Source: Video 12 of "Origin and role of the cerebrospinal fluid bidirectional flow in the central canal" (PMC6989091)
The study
The authors combine live imaging, fluid-dynamics modelling and cilia mutants to ask how cerebrospinal fluid moves in the fluid-filled lumen of the embryonic spinal cord, and what that movement does.

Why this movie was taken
It is part of mapping the fluid-filled spaces of the embryo. More rostrally, the spinal cord lumen has a large ventral opening, which the authors call the central canal, and a narrow dorsal opening. This movie looks at both at the caudal end, in the filum terminale in the tail. The embryo is Tg(β-actin:Arl13b-GFP), in which GFP labels all cilia (white on black); no mutation is stated for this movie. Age is probably about 30 hpf. Single panel, dorsal up, rostral left. White arrow: central canal (labelled). Blue arrow: not explained in the caption, probably the dorsal opening. Filmed at 100 Hz, probably by spinning disk in a paralysed embryo; the clock runs from 0.00 to 0.99 s, replayed at 20 fps. Scale bar 15 µm.

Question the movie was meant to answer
How are the two openings arranged at the caudal end of the spinal cord, and what are the cilia there like and what do they do?

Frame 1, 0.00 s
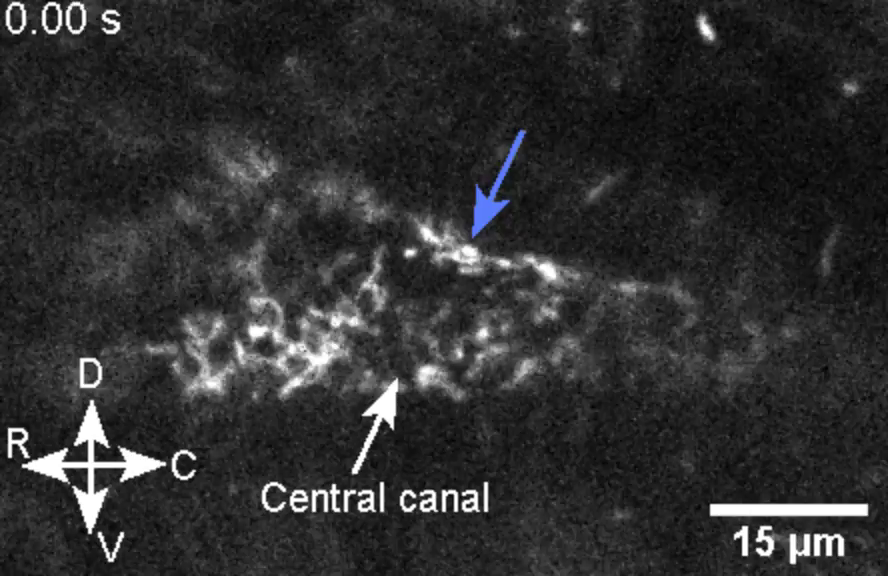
The ependymal lining of the caudal neural tube surrounds a lumen filled with cerebrospinal fluid, and its cells project cilia into that fluid. Arl13b-GFP sits in the ciliary membrane, so it outlines cilia whether or not they move; cell bodies and fluid remain dark. Known work on the more rostral cord of embryos this age shows motile cilia, concentrated ventrally on floor-plate cells and often tilted caudally, driving fluid caudally in the ventral canal, with return flow more dorsally. The experiment asks whether the filum terminale keeps two openings and whether its cilia beat.

In this frame, the central canal holds a dense mesh of curved and overlapping cilia, in a band roughly 10 µm tall. A second, thinner row of cilia lies dorsal to it, probably lining the dorsal opening. The two are separated by about 10 µm or more of mostly cilia-poor tissue rostrally, but the dorsal row slopes ventrally toward the tail and approaches the canal, as if the neural tube tapers and the openings draw together. Whether the lumens join cannot be judged from cilia alone. Isolated short cilia outside the cord are probably primary cilia of surrounding tissue. A still cannot separate beating from immotile cilia; the following frames, 10 ms apart at capture, can.

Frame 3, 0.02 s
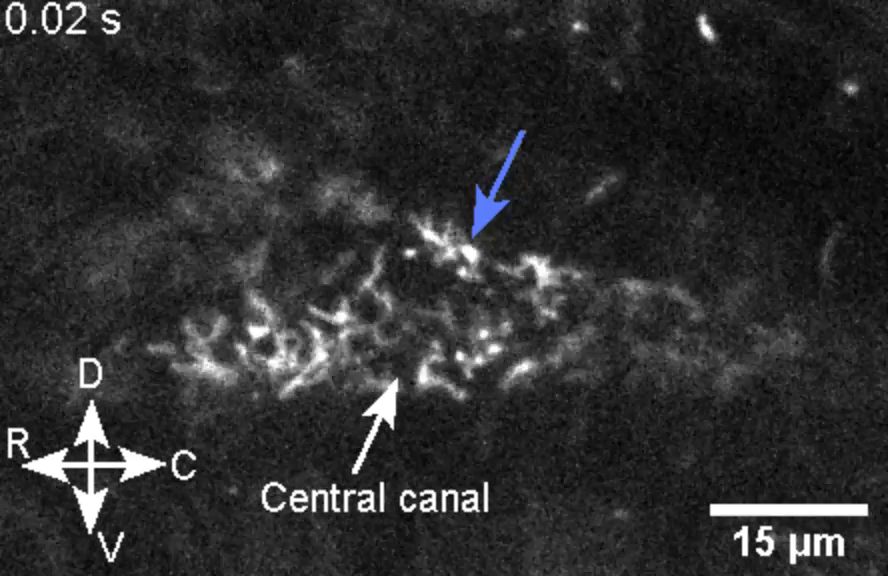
The cilia of both openings are beating, so motile cilia extend into the filum terminale. Within 10 ms, a cilium on the canal floor just caudal to the label changes from a compact blob to a hook, then at 0.02 s to a more upright, angular shape, while its ventral end stays roughly in place. That fits a shaft bending about an anchored base, probably through dynein-driven sliding of axonemal microtubules. The rostral canal mesh also rearranges in each frame.

In the dorsal row, caudal to the second arrow, a nearly straight line of cilia bows into an arch and then breaks into a tuft, so its cilia move too. The isolated cilia outside the cord hold position, which argues against tissue movement and supports their being immotile primary cilia. At the dorsal edge of the canal, a stalk keeps its upper shaft fixed, but a limb continuous with its ventral end opens from a tight loop into a wider, straighter curve. It may therefore be a dorsally anchored cilium whose distal part beats.

Two intervals are too few to give beat frequency or flow direction; fluid itself is unlabelled.

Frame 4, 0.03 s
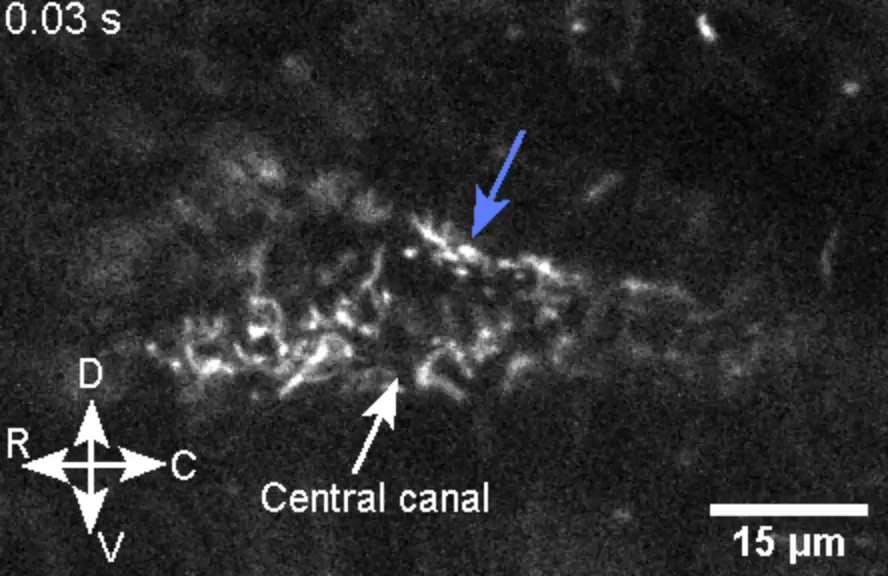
Canal cilia keep bending along their shafts while their proximal parts hold nearly still, as expected of anchored axonemes. The floor cilium just caudal to the label keeps its ventral leg and sharp rostral bend, but the part beyond the bend now arches dorsally and then back caudally. Just rostral to the label, an oblique cilium likewise keeps its lower shaft while a caudally curling arch appears at its upper end, where the signal previously curved dorsally. Part of each change could be a tip entering the optical section, or a neighbouring cilium crossing it.

In the dorsal row, the cilia just caudal to the second arrow flatten back into a nearly straight line along the wall. Straight, arch, tuft and straight again within 0.03 s hints at a fast cycle, perhaps near 30 Hz, but one return at this sampling is not a measurement.

The stalk at the dorsal edge of the canal still holds its upper shaft in place while the limb at its foot rearranges. This is the same pattern of still base and moving distal part as in the floor cilium, so it does not mark the stalk as immotile.

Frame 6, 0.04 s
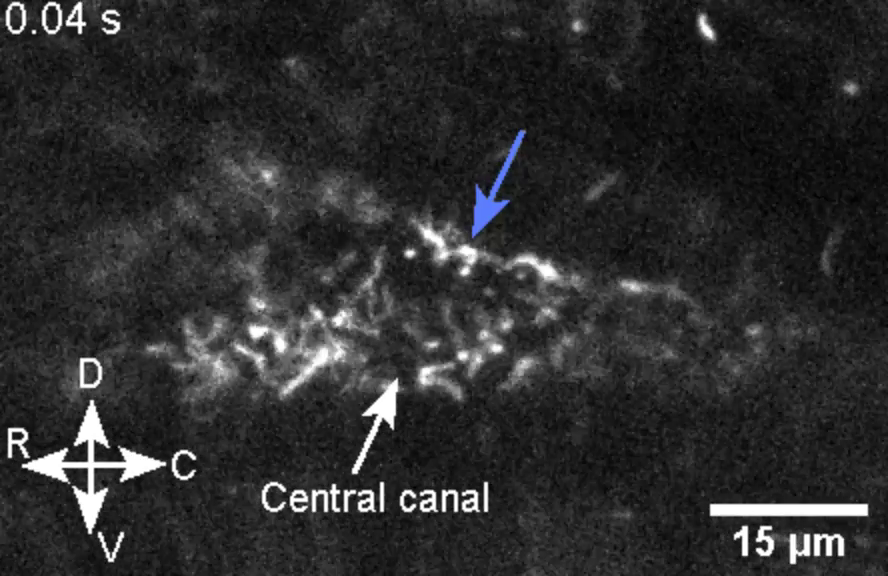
The motile cilia of both openings continue through their bending cycle, and the dorsal row now begins to repeat itself. Caudal to the second arrow, its cilia bow from the nearly straight line of 0.03 s into an arch, the same step they took at the start of the movie. Straight to arch again about 30 ms later strengthens the case for a beat near 30 Hz, although little more than one cycle, from overlapping cilia, is still not a measurement.

In the canal, the floor cilium just caudal to the label keeps its ventral leg and sharp bend, but the part beyond the bend loses its arch and lies flatter, pointing caudally. The oblique cilium rostral to the label loses its caudal curl and looks straight. Distal curvature thus disappears in 10 ms over stable proximal shafts, probably as dynein-driven bends run off the tip or the tips leave the optical section.

The stalk's upper shaft again stays put.

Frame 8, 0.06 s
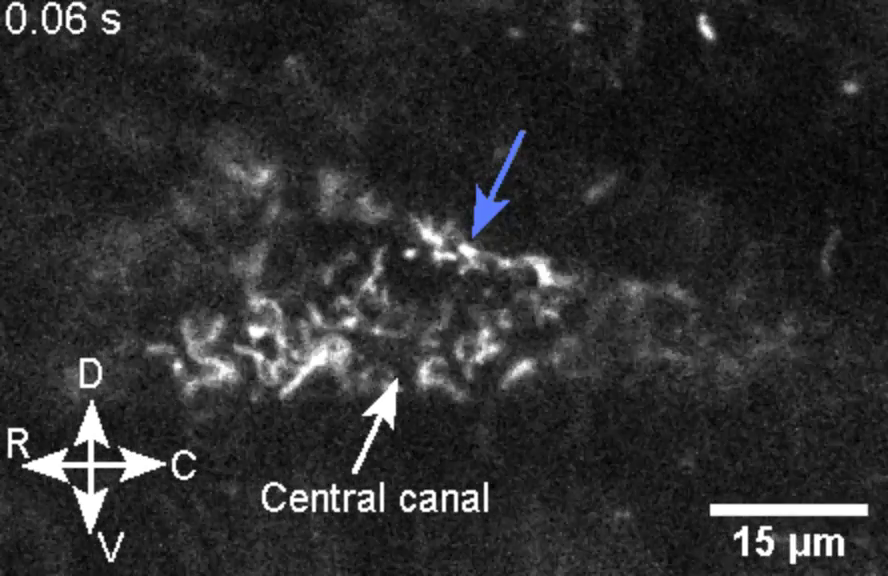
Different stretches of the ciliated lining beat at different rates, and this shows first in the dorsal row. Just caudal to the second arrow, the cilia return at 0.06 s to nearly the same straight line they formed at 0.00 and 0.03 s, a 30 ms repeat that fits about 33 Hz. A few micrometres farther toward the tail, the same row gathers into a dense tuft at 0.02 s and again at 0.06 s, closer to a 40 ms repeat or 25 Hz. The kink that remains in the row at 0.06 s is therefore probably a neighbouring group on its own cycle. Neighbouring cilia are not locked to one beat, though faster beating could alias to these rhythms.

In the canal, the floor cilium just caudal to the label contracts to a compact bend at 0.05 s and opens into a short hook at 0.06 s, smaller than its long arch at 0.03 s. The oblique cilium rostral to the label regains some curl at its upper end. Both shafts keep their bases, but neither repeats closely enough here to give a period.

The stalk's upper shaft stays still while the limb at its foot bends.

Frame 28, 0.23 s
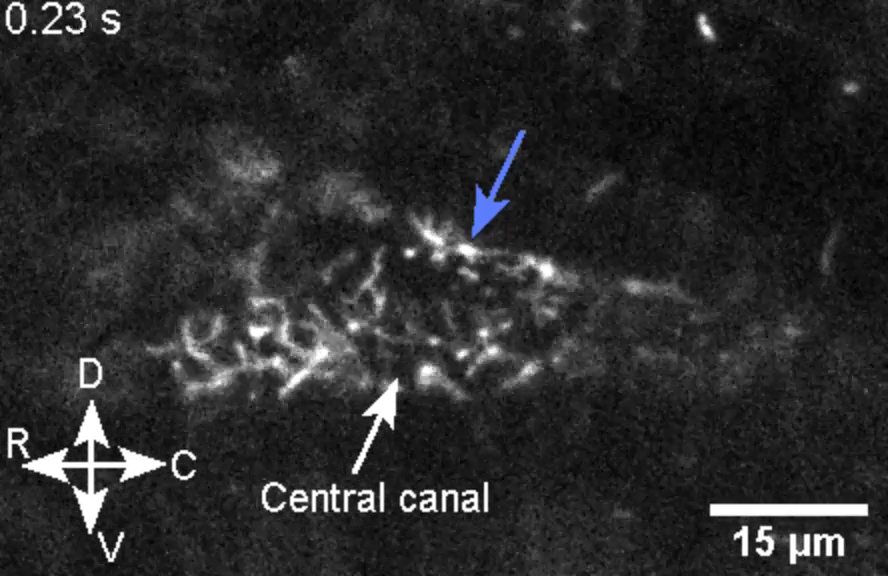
Cerebrospinal fluid in the canal appears to carry material while the cilia beat around it. From about 0.06 s, a compact Arl13b-GFP-bright body roughly 1 µm across moves just rostral to the label: about 2 µm ventrally by 0.16 s, near 20 µm/s, then back dorsally until 0.23 s, slightly more caudally. Its smooth course differs from the rapid shape changes of the cilia, so it is probably a membrane fragment or vesicle turning in a local eddy. A bright tip of a slow cilium is not excluded. Suspended particles are known from more rostral canal [PMC6143598].

The cilia sustain several rhythms. The dorsal row just caudal to the second arrow still repeats every 30 ms, about 33 Hz. A floor group caudal to the label repeats at about 22 Hz, and cilia on the rostral floor at about 17 Hz. At the rostral end of the visible canal, some alternate in every other frame, near 45–47 Hz, so aliasing remains possible.

The oblique cilium's lower shaft and the floor cilium's ventral leg hold position, so tissue drift or muscle twitching does not explain the motion. Below the stalk's fixed shaft, a bend forms near the base at 0.07 and 0.15 s and runs distally, as in a beating cilium.

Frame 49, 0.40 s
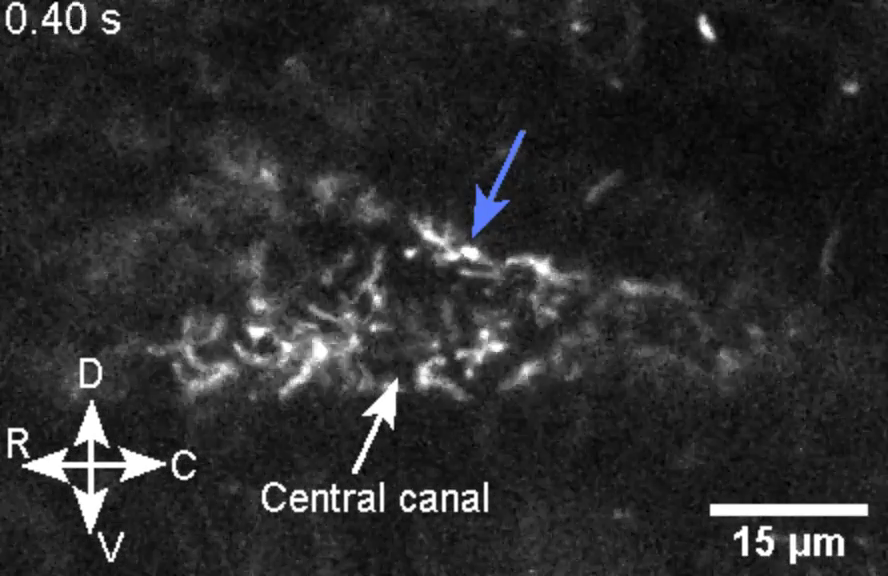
The body in the canal fluid keeps circulating among the beating cilia. It climbs to the dorsal part of the canal at about 0.26 s, edges rostrally by 0.30 s, then sinks again, about 2 µm by 0.40 s. From 0.06 to about 0.31 s its path had closed a small loop. Its rostrocaudal range is little more than 1 µm, so it is stirred in place rather than carried along the cord. This fits a local eddy between ciliated walls; a slow cilium tip remains possible, and one body cannot map the flow.

The lining itself does not reorganise: the oblique cilium rostral to the label keeps its lower shaft and the floor cilium just caudal to it keeps its ventral leg. The floor cilium lies flat at 0.36 and 0.39 s but follows no clean rhythm. The dorsal row just caudal to the second arrow and an arching cilium in the rostral canal still repeat every 30 ms, while the row farther toward the tail takes about 45 ms.

The stalk keeps its upper shaft while the caudal limb below it bends at uneven intervals. A fainter rostral limb stays nearly still and is probably a second cilium. The stalk is thus probably a dorsally rooted, beating cilium, which would give the canal motile cilia on both walls.

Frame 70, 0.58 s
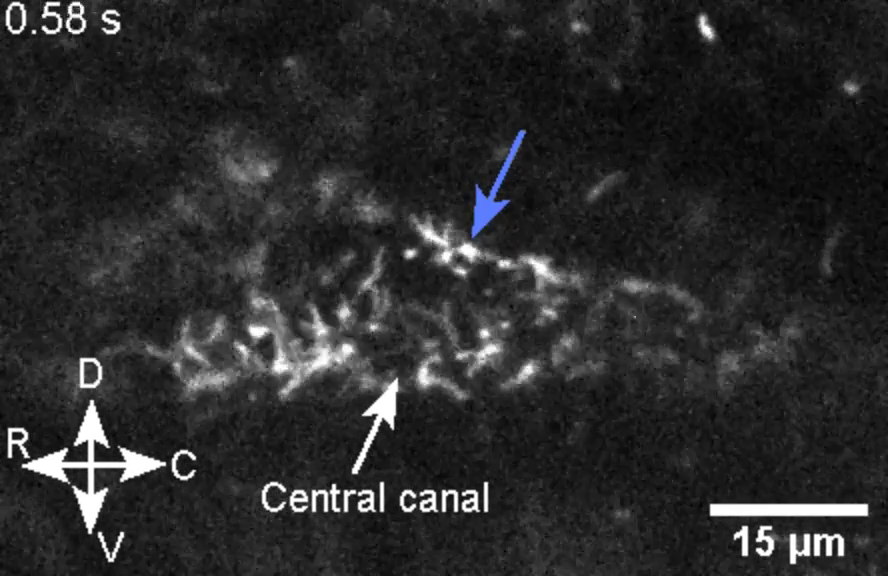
The body in the canal fluid slows and settles while ciliary beating continues. It sinks about another 1 µm from 0.40 to 0.52 s, then stays beside the upper end of the oblique cilium rostral to the label until 0.58 s. It may be trapped in slower fluid or lodged against that cilium; the frames do not tell which.

The ependymal cilia beat in both openings with no lasting change in where they are anchored. The oblique cilium still bends above a fixed lower shaft. Farther rostrally in the canal, a cilium forms the same arch at 0.52 and 0.55 s, again a 30 ms repeat, and the dorsal row just caudal to the second arrow keeps the same period. Farther along that row the repeat is about 45 ms, so the local rates persist.

The stalk at the dorsal edge of the canal keeps its upper shaft while the limb below it forms bends and loops at uneven spacing. These support a dorsally rooted motile cilium but give no beat frequency.

Beating from opposing walls would probably stir the narrow caudal lumen; the body's short path fits this, but whether net flow is driven here cannot be seen.

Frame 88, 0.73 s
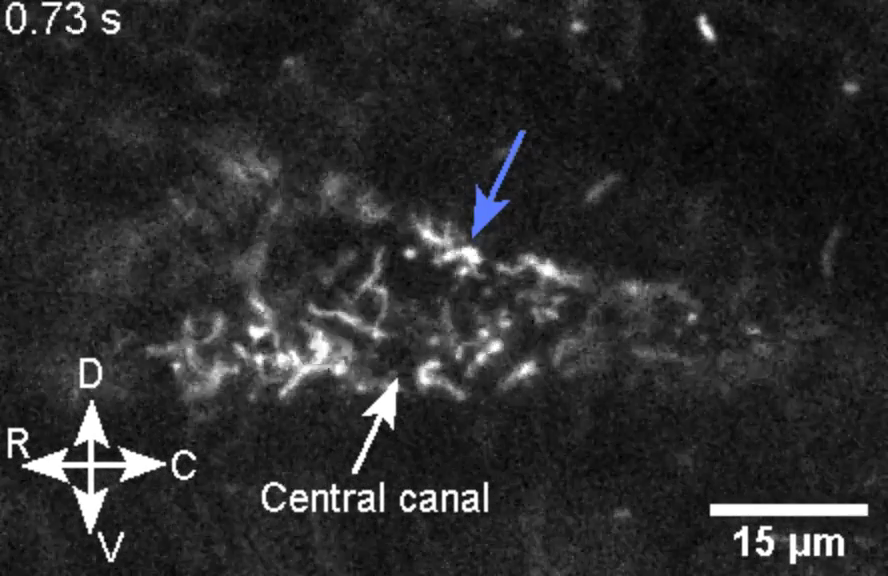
The ependymal cilia are still beating in both openings, with anchorage and overall arrangement unchanged, so the lining remains in the same working state. The floor cilium just caudal to the label keeps its ventral leg while its upper part varies.

Between the label and the stalk, a cilium about 7 µm long lies across the canal at 0.70 and 0.71 s, is lost from that line at 0.72 s and lies there again, more oblique, at 0.73 s. It either swings through the optical section or is replaced there by a neighbour; one return gives no rhythm.

The stalk's upper shaft stays put, and two limbs diverge from its ventral end. One axoneme does not branch, so two cilia overlap here: the caudal limb bends continuously with the stalk, while the fainter rostral limb barely moves.

The bright body beside the oblique cilium can no longer be separated from it after about 0.62 s. A similar compact spot lies near the canal floor from 0.71 s; it may be the same body, but its passage is not seen.

Rostrally, a faint strand spans part of the gap between canal and dorsal row at 0.72 and 0.73 s. If it is a motile cilium, part of that gap may be fluid rather than tissue.

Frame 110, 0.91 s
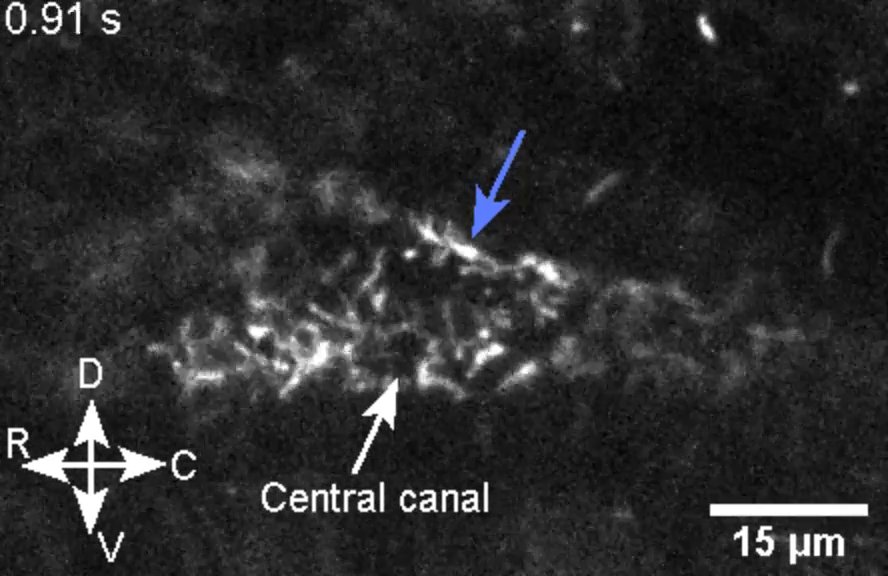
The ependymal cilia keep beating in both openings without a change in anchorage or layout, so activity is steady. The oblique cilium rostral to the label retains its lower shaft, and the floor cilium just caudal to it retains its ventral leg, while signal beyond them keeps rearranging. In the dorsal row just caudal to the second arrow, the arch at 0.87 s collapses and re-forms at 0.90 s, again close to 33 Hz, with aliasing unresolved.

Below the stalk's fixed shaft, the caudal limb continues to change, and at 0.91 s it is only a short, thick stub. A beating cilium whose tip leaves the optical section would look like this.

The compact spot near the canal floor stays put until about 0.78 s, then appears to shift some 2 µm caudally by 0.84 s as it fades. This would fit caudal movement of fluid along the floor, as known more rostrally, but a single faint spot is weak evidence.

Rostrally, the faint strand in the gap is visible at 0.85 s but reduced to a patch by 0.91 s, weakly supporting a moving cilium there. Toward the tail, where the openings converge, faint wavy cilia also shift, so motile cilia probably extend into the tapering end. Whether the lumens join, or fluid flows there, remains unseen.

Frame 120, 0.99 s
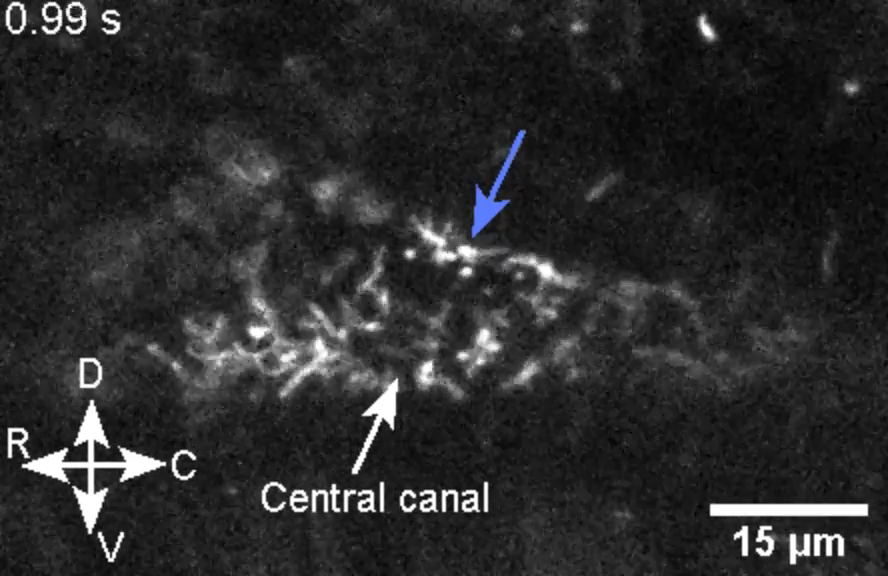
The ependymal cilia are still beating in both openings as the recording ends, with no lasting change in anchorage. The oblique cilium rostral to the label and the floor cilium's ventral leg hold their places, so about one second captures steady motility.

At 0.97 s a closed ring about 3 µm wide, plus a rostral limb, appears below the stalk, and by 0.99 s both have broken up. Stalk, ring and limb together would be nearly 20 µm long, against the roughly 7 µm cilium seen earlier, which supports at least two overlapping cilia: a bending one that continues the stalk, and a neighbour. Below the dorsal row, a small loop at 0.93 s gives way to a short line and then to points, as expected of cilia bending through the optical section.

Toward the tail, faint dorsal and ventral strands still enclose a darker space, as they have since the first frames, while the strands themselves shift. This suggests, but cannot prove, that the openings merge into one ciliated lumen. Beating there probably stirs cerebrospinal fluid, but net flow remains unmeasured, and frequencies near the limit of 100 Hz sampling remain provisional.

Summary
The ependymal cells lining the caudal neural tube carry motile cilia in both openings, and these beat from the first frames to the end of the one-second recording. Arl13b-GFP in the ciliary membrane shows shafts bending over nearly fixed proximal parts, probably by dynein-driven microtubule sliding. There is no single beat frequency. The dorsal row just caudal to its arrow repeats every 30 ms, about 33 Hz, while its next stretch toward the tail beats at 22–23 Hz. In the canal, separate patches repeat at about 18, 22, 31 and 45–47 Hz, and the floor cilium just caudal to the label shows no clean rhythm. Rates up to 45 Hz are reported in embryonic central canal [PMC10617989]; at 100 Hz sampling, beating above 50 Hz would alias. Bases stay put without tissue drift. No stimulus or transition appeared: this is sustained activity. A bright body turning in the canal between 0.06 and 0.50 s probably reports stirred fluid.

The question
The movie answers this partly. The central canal holds a dense ventral band of cilia, about 10 µm tall, and a thinner dorsal row lies where the dorsal opening is expected (0.00 s). The dorsal row slopes ventrally toward the tail, and faint dorsal and ventral strands there surround a darker space throughout, so the openings may merge; without a lumen or cell-border marker this is unproven. The cilia are long, about 7 µm where one could be followed (0.70–0.73 s), curved and motile in both openings. In the study's recording of the more rostral canal, cilia dorsal to the canal stay still, and only ventral cilia are described as motile in the embryo [PMC10617989]; the beating dorsal row therefore sets the caudal end apart. What the cilia do to net flow is not shown.

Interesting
First, a compact body about 1 µm across moves smoothly just rostral to the label. It goes about 2 µm ventrally, 2.5 µm dorsally and 3 µm ventrally again from 0.06 to 0.50 s, at roughly 15–25 µm/s, with little net rostrocaudal travel. It is probably a membrane fragment or vesicle in a local eddy. Confidence in the motion is high; in the cause, moderate, since a slow cilium tip could mimic it. Tracer beads here would test it.

Second, neighbouring patches beat at different rates, so the caudal cilia probably do not share one synchronised wave. Confidence is moderate; filming at 500 Hz would exclude aliasing. The stalk at the dorsal edge, a fixed shaft with a bending limb, is probably a dorsally rooted motile cilium beside a nearly still one.

Third, beating from dorsal and ventral walls in a tapering end could mix fluid or turn it between openings. This is a guess; photoactivated dye, in wild type and cilia mutants, would test it.

